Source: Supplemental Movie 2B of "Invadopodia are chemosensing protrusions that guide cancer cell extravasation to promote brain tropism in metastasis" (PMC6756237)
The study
The authors inject human cancer cells into the veins of the chick embryo chorioallantoic membrane (CAM), a thin membrane rich in capillaries, and film them live by confocal microscopy. They ask how invadopodia, actin-rich protrusions of invasive cells, behave while cells leave the bloodstream, and what the kinase PAK1 does in this, using PAK1 knockdown.

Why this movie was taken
It belongs to the description of protrusion behaviour in cells arrested in CAM capillaries. A single view shows a green fluorescent cell, most likely an MDA-MB-231 breast cancer cell. Green is ZsGreen, either alone or fused to the invadopodia protein TKS5; the caption does not say which. Red is injected lectin labelling the luminal surface and junctions of endothelial cells; the paper describes the stromal space as black. The cell is probably a control, but the caption does not state this. Frame interval and scale are not given.

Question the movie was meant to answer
How do the shape, position and protrusions of a cancer cell in the capillary bed change over time relative to the endothelium?

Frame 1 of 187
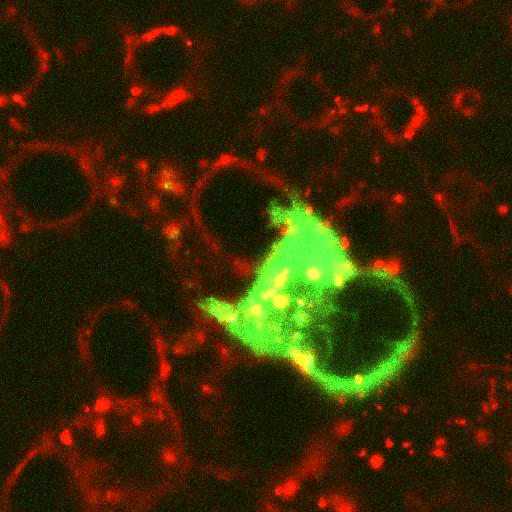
The chick CAM carries a flat, dense capillary plexus in which blood flows around small islands of stroma. Injected lectin binds the endothelium's luminal surface and junctions, so the lectin-rimmed dark profiles are probably stromal islands, although unlabelled lumen is also dark and one plane cannot always separate the two. A circulating tumour cell that lodges here must hold on, then push through endothelial junctions and basement membrane to leave. Invadopodia, built on actin and the scaffold TKS5, are thought to help by delivering matrix-degrading proteases; PAK1 is the regulator under study. This movie follows how one arrested cell's protrusions and position change against the vessel wall.

The cancer cell is already arrested and polarized. Its angular cytoplasm appears wedged between neighbouring lectin-lined profiles, while a large, rounded region that largely excludes ZsGreen, probably the nucleus, sits at the opposite end inside a thin cytoplasmic rim. A blunt protrusion extends from one corner, and a frayed one at the tip reaches the adjacent endothelial rim and seems to cross it. These are candidate invadopodia, but ordinary exploratory protrusions would look similar. Lectin-positive spots overlap the cytoplasm, probably endocytosed lectin, which would suggest exposure to plasma. Extravasation cannot be judged yet.

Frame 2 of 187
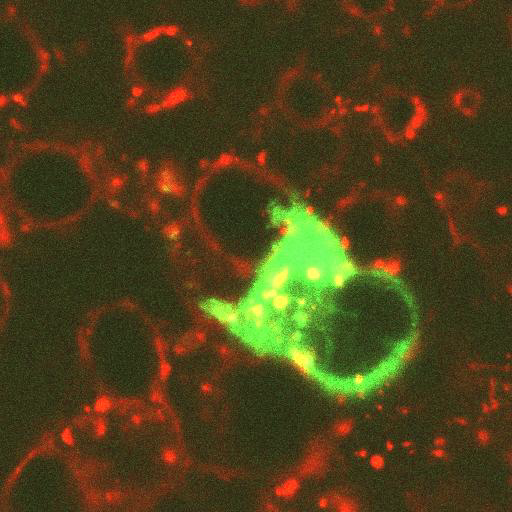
The cancer cell holds its position and shape over this single interval, which fits a cell firmly lodged among the capillary walls rather than one sliding with the flow. Its nuclear end, the blunt corner protrusion and the frayed tip at the neighbouring endothelial rim all keep their outlines. Both protrusions therefore last at least one frame interval, but that is too short to tell a stable invadopodium from a slow exploratory extension, and the tip has not visibly advanced past the rim.

The lectin-positive spots overlapping the cytoplasm also stay essentially in place. They are therefore not drifting freely in plasma, though they could be either endocytosed or stuck to the cell surface. The endothelial outlines are unchanged too, with no sign of a junction opening. The haze across the whole field is a uniform rise in image background, not ZsGreen leaking from the cell.

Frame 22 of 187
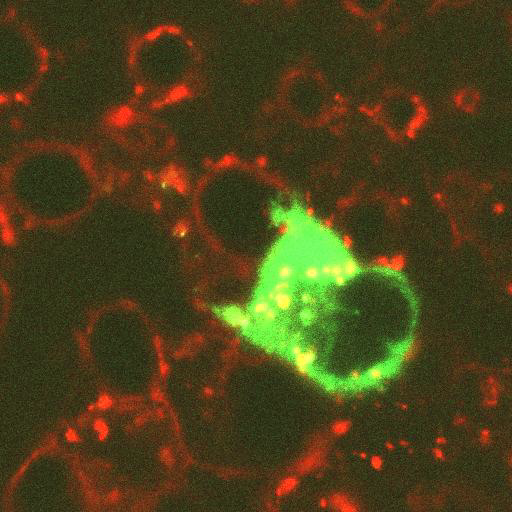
The cancer cell is slowly remodelling one side while the rest stays anchored. The blunt corner protrusion and adjoining flank draw back gradually toward the cell body, and the protrusion ends shorter and more tapered. This suggests local actomyosin contraction or weakened adhesion there, so this protrusion behaves more like a withdrawing exploratory extension or trailing process than an advancing invadopodium. The nucleus does not move to compensate, so the cell is reshaping rather than migrating. The rim beneath it does probe briefly: a thin spike buds from the underside near frame 12, lengthens until about frame 18 and has almost withdrawn by the end, as a short-lived actin protrusion would.

The frayed tip persists at the endothelial rim. Its small fingers change shape, but the cell body does not advance through, so it remains the better invadopodium candidate, without evidence yet of extravasation.

The lectin-positive spots rearrange within the cytoplasm, several now lying in a row beside the nucleus. This favours endocytic vesicles over particles stuck outside, though some could still be surface-bound. A lectin-bright body with a faint rounded outline appears abruptly at a distance, possibly a blood cell lodging or passing.

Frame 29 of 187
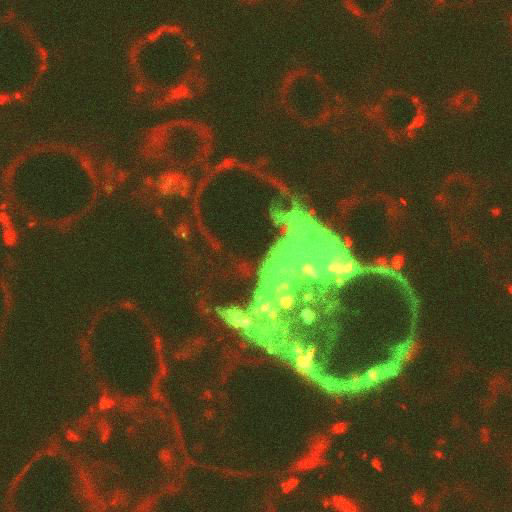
The blood-borne body noted earlier now looks like a cell caught in the plexus rather than one passing through. It stays in the same gap over the whole interval while turning and deforming, and its lectin-coated outline resolves into an oval around a dark centre, plausibly the nucleus that avian blood cells keep. Its orientation and outline differ from frame to frame, as expected of a loosely tethered cell pushed by flow. The straight cut through its image always falls on the same line, so it comes from the recording and does not time any jerk. A free cell in this gap supports the spaces between the lectin-rimmed profiles being lumen, and the profiles being stromal islands.

The tumour cell, by contrast, stays firmly anchored. Its fingers at the endothelial rim now enclose a small dark pocket, perhaps a curled ruffle or a bleb; the tip remodels without advancing. The tapered corner process shortens slightly further. The row of lectin spots beside the nucleus regroups into fewer, larger clusters, consistent with endosomes moving and perhaps fusing, although a small focus change could contribute.

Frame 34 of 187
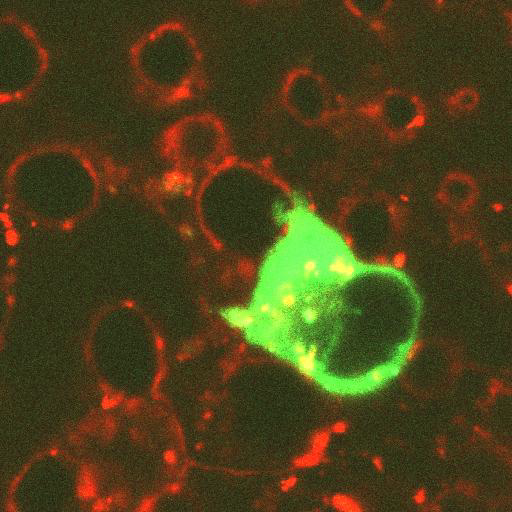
The trapped blood-borne cell slips and lodges again. Its image blurs in a single frame, then reappears about a third of its width closer to the stromal island that the tumour cell touches, with a rounder outline, and stays there. One quick step followed by a pause fits a deformable cell pushed by flow through a tight, sticky gap, though this rests on one event.

The tumour cell shows no comparable movement. Its body, nuclear end and tapered corner process keep their relation to the islands, so the corner process has almost paused rather than continuing to shorten. The fingers around the dark pocket persist but look fainter, through slight thinning or a small focus change. They lie inside the island's lectin rim. If that interior is stroma, they may be a small foothold across the endothelium, but a finger above or below the rim would look the same. The lectin clusters largely hold position, showing no further clear endosome fusion.

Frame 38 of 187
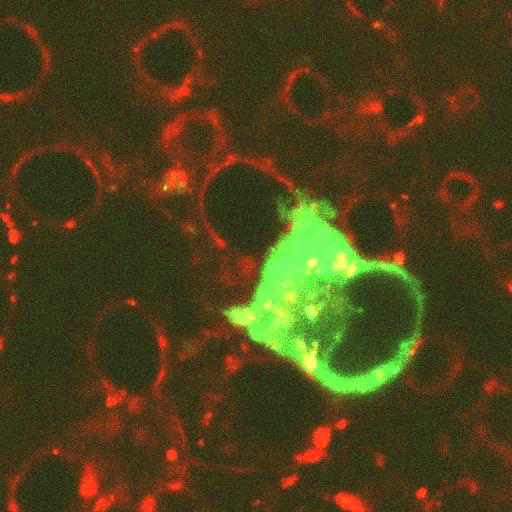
The cancer cell's tip becomes more active and pushes out a second thin protrusion on the side facing the smaller neighbouring island. It starts as a faint nub beside a lectin-bright spot, then widens over the next two frames into a lobe with an uneven edge, while the older fingers inside the larger island's rim persist. The weak ZsGreen signal fits a thin volume of cytoplasm, and the irregular outline favours an actin-driven ruffle or lamellipodium over a smooth, pressure-driven bleb, though this view cannot settle it. Some nearby profiles sharpen or fade, so a focus shift may exaggerate the growth.

The new lobe lies between two islands, probably in lumen, so the cell may be probing along the vessel wall there rather than crossing it. Protrusion at the tip therefore need not mean invasion, which weakens the case that the older fingers are invadopodia. The nuclear end and corner process stay put, so the cell extends locally without advancing.

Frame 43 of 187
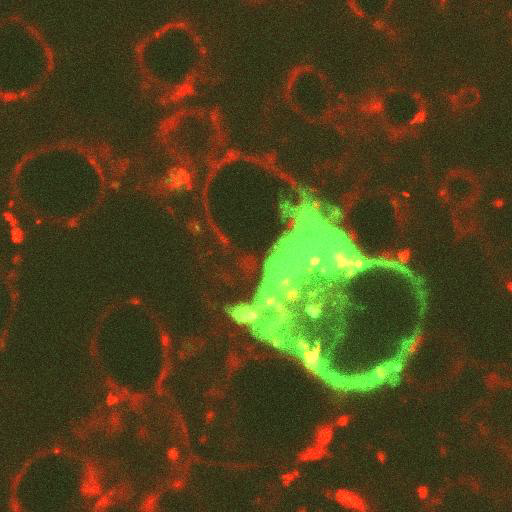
The cancer cell protrudes again from its nuclear end, which had been smooth since an early underside spike withdrew. The thin cytoplasmic rim below the nucleus first thickens, then over the last two or three frames bulges into a small, blunt lobe beside the small neighbouring island; a fainter bump roughens the rim farther round, toward the shoulder. Cytoplasm is probably being pushed out there by local actin assembly or by pressure at a weak point in the cortex, so this could be a ruffle or a bleb. The adjacent island fades at the same time, so a focal shift may have brought part of the lobe into view.

Protrusive activity is thus not confined to the tip, and the cell is less strictly polarized than it first seemed. The second tip lobe persists through this interval, which supports a real extension over a focus artefact, but neither it nor the older fingers advance clearly. The corner process and cell body stay anchored, with no sign of extravasation.

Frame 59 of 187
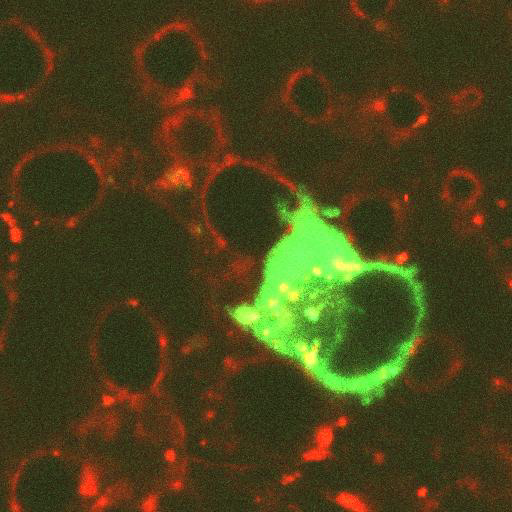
The cancer cell's protrusions around the nuclear end turn over while its body stays anchored. The blunt lobe beside the small island frays, then sinks back into the cytoplasmic rim within about ten frames. A new ragged tuft later emerges farther round toward the underside, and small points appear on the opposite shoulder of the rim. Either separate actin assembly sites are switching on and off, or one active zone is travelling along the cortex. The tuft's uneven edge favours ruffling over a smooth bleb. Such short-lived extensions look like exploration rather than sustained invasion.

At the tip, the broad second lobe condenses into a narrow, slightly bulbous finger pointing at the smaller island's endothelium, with no visible crossing. This could reflect collapse of a ruffle around an actin core, although nearby islands sharpen, so a focus shift may contribute. The older fingers thin but remain inside the larger island's rim, making them the longer-lived invadopodium candidates, still without cell-body advance.

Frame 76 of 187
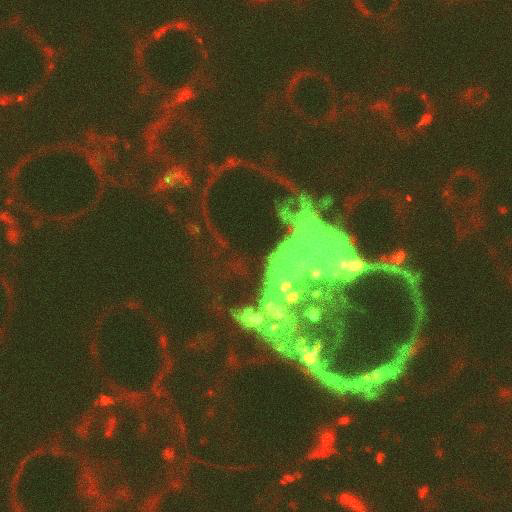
The cancer cell's tip keeps remodelling its protrusions without gaining ground. The narrow finger facing the smaller island broadens and curls into a loop around a dark pocket, then over the last frames breaks down to a faint nub that never crosses that endothelium. This fits a membrane ruffle folding and being withdrawn, and weakens the earlier idea of a stable actin core. The fingers inside the larger island's rim instead become fuller and more lobed, but reach no deeper; nearby rims fade, so a focus change may contribute. Their persistence keeps them the better invadopodium candidates. The underside tuft broadens into a blunt edge while the nuclear end stays anchored.

The trapped blood-borne cell stretches and settles back away from the larger island. This reversal suggests a tethered cell rocking under changing flow, rather than one pushed steadily onward. A tiny ZsGreen-channel spot shows up again in the separate lectin-bright patch beside it, where similar spots were visible in the first frames, and lasts to the end of the interval. It is perhaps tumour-cell debris or autofluorescence.

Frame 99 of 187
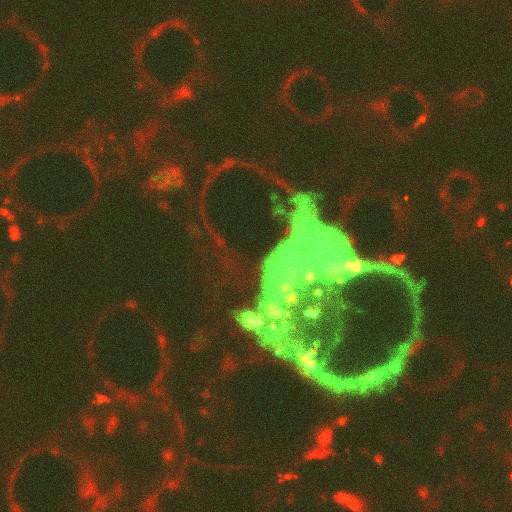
The cancer cell's tip runs another cycle of extension and withdrawal. The faint nub on the smaller island's side regrows into a forked arm, then draws back, so the breakdown noted earlier was not final. Meanwhile the flanks behind the tip draw in to leave a narrow stalk, perhaps through local actomyosin contraction. The fingers inside the larger island's rim become thin and patchy without reaching deeper. They still outlast the other extensions, but this shrinkage weakens the case for a growing invadopodium, unless they have partly left the focal plane.

Around the nuclear end, the underside projects a narrow finger farther along the rim and mostly withdraws it. At the opposite shoulder a small knob sinks away by about frame 94 and a spike forms there again by the end. The nucleus stays put, so probing continues without extravasation.

The trapped blood-borne cell stays caught. Its outline blurs near frame 88, returns within a few frames and can still be traced faintly at the end, slightly farther from the larger island. It is probably still rocking in its gap, and a small focus shift, suggested by a rim sharpening beside the nuclear end, may add to the blurring.

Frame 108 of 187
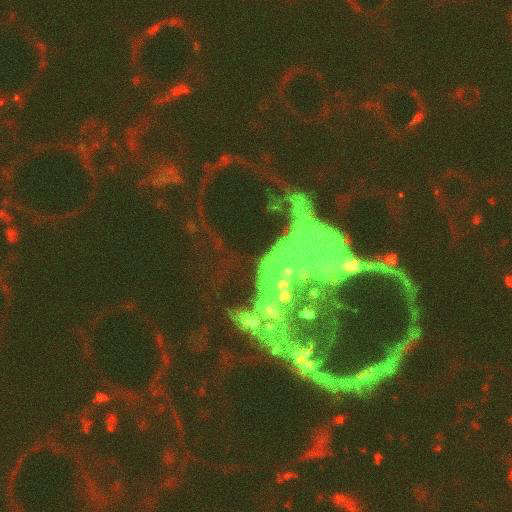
The cancer cell goes through a quieter spell in which small protrusions turn over and its grip on the vessel bed does not change. At the tip, the short remnant of the forked arm on the smaller island's side is absorbed, leaving a smoother, rounded knob on the stalk. The fingers inside the larger island's rim persist but reach no deeper. Around the nuclear end, the re-formed shoulder spike shrinks while a small bump appears lower on the same rim, again consistent with short-lived actin assembly sites.

Several island rims fade about midway, including the one beside the nuclear end, so a focus shift may account for some of these small changes. It may also explain why two lectin-positive spots beside the nucleus now look brighter and better aligned. The blood-borne cell's outline is still faintly present.

A thin ZsGreen-positive line running into the nuclear region persists throughout, and is probably cytoplasm in a fold of the nuclear envelope, as might occur in a squeezed nucleus. There is still no sign of extravasation.

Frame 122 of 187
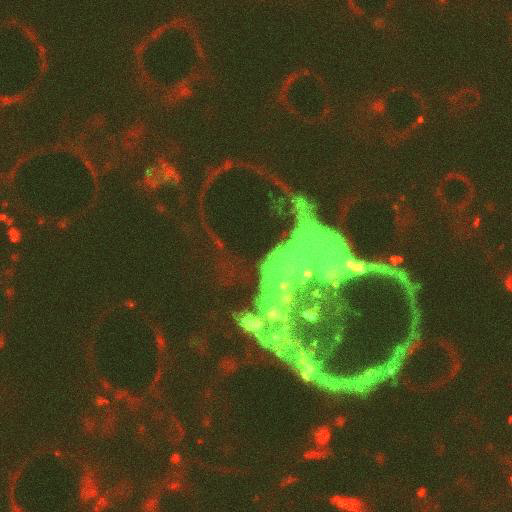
The cancer cell remains lodged and adds only small spikes, while a field-wide focus change about midway, near frame 117, exposes a slightly different level of the plexus. Many island rims sharpen together, and the small island against the lower flank of the nuclear end, which had faded, regains a clear lectin rim. This is the same endothelium coming back into view, and it shows how closely that end is hemmed in.

At this level the fingers still lie inside the larger island's sharpened rim, faint and patchy. Their position therefore holds over at least a little depth, which modestly favours a foothold across the endothelium, though they go no deeper and the cell body does not follow. The knob at the tip looks narrower, and short spikes mark the shoulder and underside of the nuclear end, perhaps renewed actin-driven probing or parts of the surface newly in focus.

The trapped blood-borne cell's faint outline is lost with the refocus, leaving a lectin-positive patch, so it may have left the focal plane rather than the vessel. The lectin spots beside the nucleus look smaller and more scattered, but the refocus prevents reading this as endosome movement. The ZsGreen-channel spot in the separate lectin patch is visible again, probably for the same reason.

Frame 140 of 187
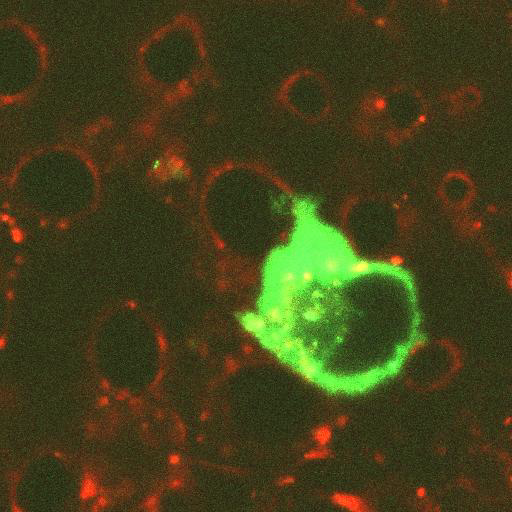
The cancer cell keeps its foothold while small protrusions elsewhere turn over. At the tip, the narrowed knob widens again late in the interval and puts out a short, faint ledge toward the smaller island, on the same side where earlier lobes grew and withdrew. Renewed actin assembly at a recurrently active patch of cortex is the likely cause. The fingers inside the larger island persist, shifting in outline but going no deeper, and the lectin rim meets the cell between them and the knob. That fits a thin process crossing the endothelium, though one plane cannot show a continuous neck through it.

On the nuclear end, the existing shoulder and underside spikes flatten. Beside a lectin-bright spot on the shoulder, a thinner spike lengthens until about frame 130 and is gone within three or four frames. Focus is steady here, so this is true extension and withdrawal. The rim is then smooth until a small point forms lower down against the adjoining island. The nucleus and body do not advance, so extravasation is still not evident. In the separate lectin patch, the ZsGreen-channel spot becomes brighter and finally appears double, perhaps debris rotating or shifting through focus.

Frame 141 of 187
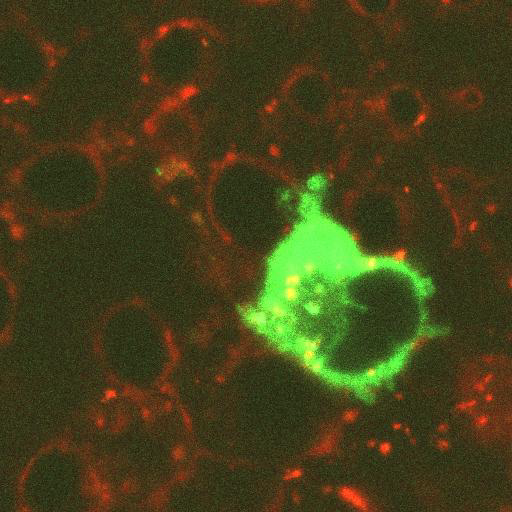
The cancer cell keeps its lodging, but this single step probably spans a refocus or a pause in recording. Island rims change shape across the whole plexus, and the profile beside the nuclear end's lower flank drops out of view. The new protrusions therefore cannot be timed as growth within one interval.

At this level the tip carries a rounded bulb on a thin neck, running between the two islands, probably in lumen. It could be a bleb or a finger with a swollen end. The nuclear end bears a blunt shoulder knob, a slender spike and a ragged underside tuft, at sites that have been active before. Inside the larger island, the fingers shrink to a small spot that only very faint ZsGreen signal joins to the cell's flank. A thin link, or one mostly above or below this plane, would look like this, so a foothold across the endothelium is neither strengthened nor excluded. A faint arc returns where the blood-borne cell's outline used to be, which suggests that cell was hidden rather than dislodged. The nuclear fold looks sharper, and the body has not advanced.

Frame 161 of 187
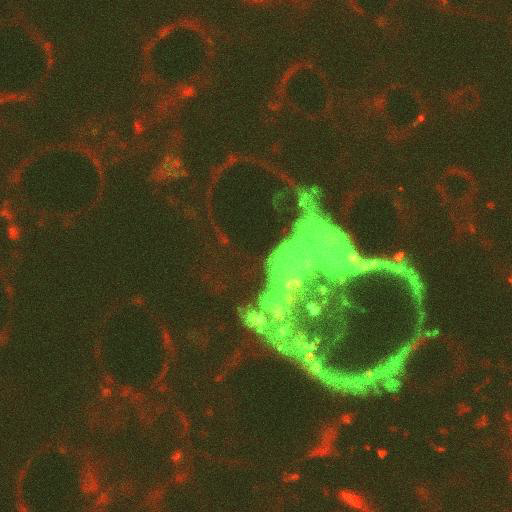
The cancer cell withdraws several exploratory protrusions while its body and nuclear end stay lodged. At the tip, the bulb on its neck shortens early into a broad, ragged stub. The shoulder knob on the nuclear end flattens into the rim. The slender spike below it holds or slightly lengthens until about frame 147, then shortens steadily, its end becoming slightly swollen, as expected if actin disassembly or retrograde flow outpaces assembly. The underside tuft condenses into a rounded lobe closer to the neighbouring island.

That island's lectin rim returns gradually, so focus is probably drifting back and may exaggerate some of these changes. The spike runs along its border rather than visibly piercing it.

Inside the larger island, the faint spot opens late into a ring touching the tip. A hollow ring fits a curled ruffle or cup better than a bleb filled with ZsGreen cytoplasm. It lies no deeper in the island than the earlier fingers. The foothold therefore remains plausible, but there is no extravasation.

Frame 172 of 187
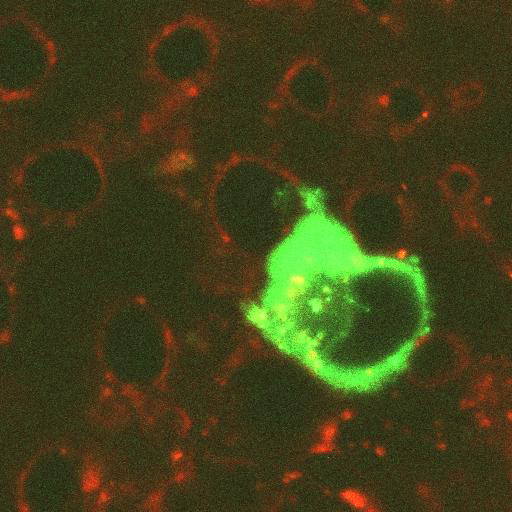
The cancer cell keeps clearing exploratory protrusions from its nuclear end, without moving its body. The rounded underside lobe goes first, collapsing into a ragged edge within about two frames, after which the rim slowly smooths. The slender spike shortens more gradually to a nub at the adjoining island's border. That island's lectin rim stays visible throughout, so true withdrawal is more likely here than loss of focus. The spike leaves no visible gap in the endothelium, which favours probing over invasion.

The shoulder moves the other way: a small knob reappears early beside a lectin-bright spot and lasts as a low, patchy bump. Protrusion and retraction are therefore probably controlled locally, by separate patches of actin cortex, rather than by a cell-wide shutdown.

Inside the larger island, the ring breaks into faint patches while the neighbouring stub narrows. This fits an unstable ruffle or cup, and again gives no evidence of a deepening invadopodium or of extravasation.

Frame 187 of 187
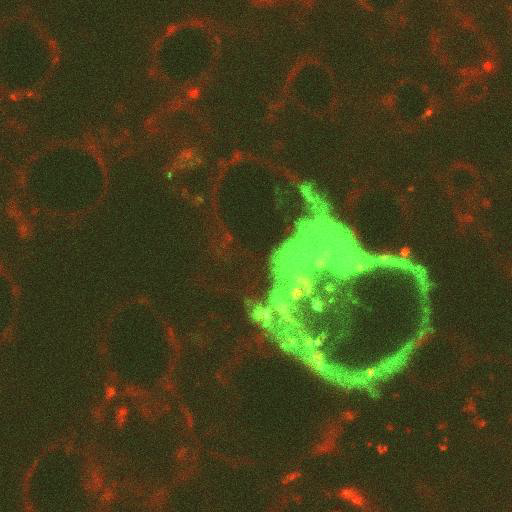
The cancer cell ends the movie still probing from several sites and still lodged in the plexus. On the nuclear end, the shoulder knob flattens while a small point forms farther down the rim and persists. That point appears before a focus jump near frame 181 shifts the island rims across the field, so it is probably new local protrusion. A short underside spike shows up only with the jump and then lasts, so its growth cannot be timed.

At the tip, the stub lengthens and swells into a patchy lobe just before the jump, which fits a last burst of ruffling. Afterwards it is a slanted process that ends at the larger island's rim. Cytoplasm may be drawn into one finger along the vessel wall, or a different level may be in view. The patch inside that rim stays faint and goes no deeper. Far from the cell, a second lectin-outlined body appears around the time of the jump, possibly another blood-borne cell lodging.

Over the whole recording, protrusions repeatedly form and withdraw while the nucleus and body hold their place among the islands. This fits firm arrest with exploration; the tip's foothold remains an unproven invadopodium, and the cell has not visibly extravasated.

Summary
The CAM plexus lets blood flow around lectin-rimmed profiles, probably stromal islands, and a tumour cell arrested among them must hold its place before it can cross the endothelium. This cell is lodged from frame 1 to frame 187, and its cortex remodels while its body and nucleus stay put. Times are frame numbers because the interval is unknown.

The corner process shortens by frame 22, then more slowly. The tip extends a second lobe by frame 38, narrows it by 59, curls and nearly loses it by 76, then regrows and withdraws a fork by 99. The nuclear end sends out a brief underside spike (frames 12–22) and from about frame 38–43 forms and retracts lobes, tufts and spikes until the end. Local actin assembly and actomyosin contraction probably drive this turnover. Fingers inside the larger island's rim recur throughout but never reach deeper than in the first frames. A blood-borne cell caught nearby rocks in its gap from frame 22. Its outline is lost at the refocus near frame 117 and partly returns at 141. Focus changes (near frames 28–43, 117, 141 and 181) limit the timing of some events. Extravasation is not seen.

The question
The movie answers partly. It shows clearly that the cell's position hardly changes relative to neighbouring islands: the nucleus shifts by less than a tenth of its own width. The outline meanwhile changes from angular with a long corner process (frame 1) to rounder-flanked with a short one (frames 76–187). Protrusions are mostly short-lived and arise at both the tip and the nuclear end (frames 12–22, 38–59, 76–99, 126–134, 161–172).

Whether any crosses the endothelium stays open. Fingers lie inside the larger island's rim in frames 1, 34, 76 and 140, but one focal plane cannot show a continuous neck through it. ZsGreen also cannot identify invadopodia by itself, and without a confirmed construct or a comparison cell, the movie says nothing about PAK1.

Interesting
1. Protrusions recur at the same places: the tip's side facing the smaller island, the shoulder and the underside. This could reflect lasting cortical polarity or local endothelial contact. Confidence is moderate, given the focus changes. Volumetric imaging with an actin reporter, plus mapping of protrusion sites against endothelial contacts, would test it.

2. Lectin spots overlapping the cytoplasm regroup early and fewer are bright by frames 140–187, while rounded ZsGreen-bright spots remain beside the nucleus. The lectin may be in endosomes that move and degrade their load; the ZsGreen spots could be reporter aggregates or vesicles. Confidence is low, because lectin contrast also falls by about half across the field. Endosome markers, a pH-insensitive lectin dye and bleaching controls would separate these.

3. A thin ZsGreen line crosses the nuclear region in several frames, including 34 and 187, perhaps a nuclear-envelope fold caused by confinement. Confidence is moderate that the line is persistent, low on its cause. A lamin or DNA label, compared between arrested and unconfined cells, would test it.

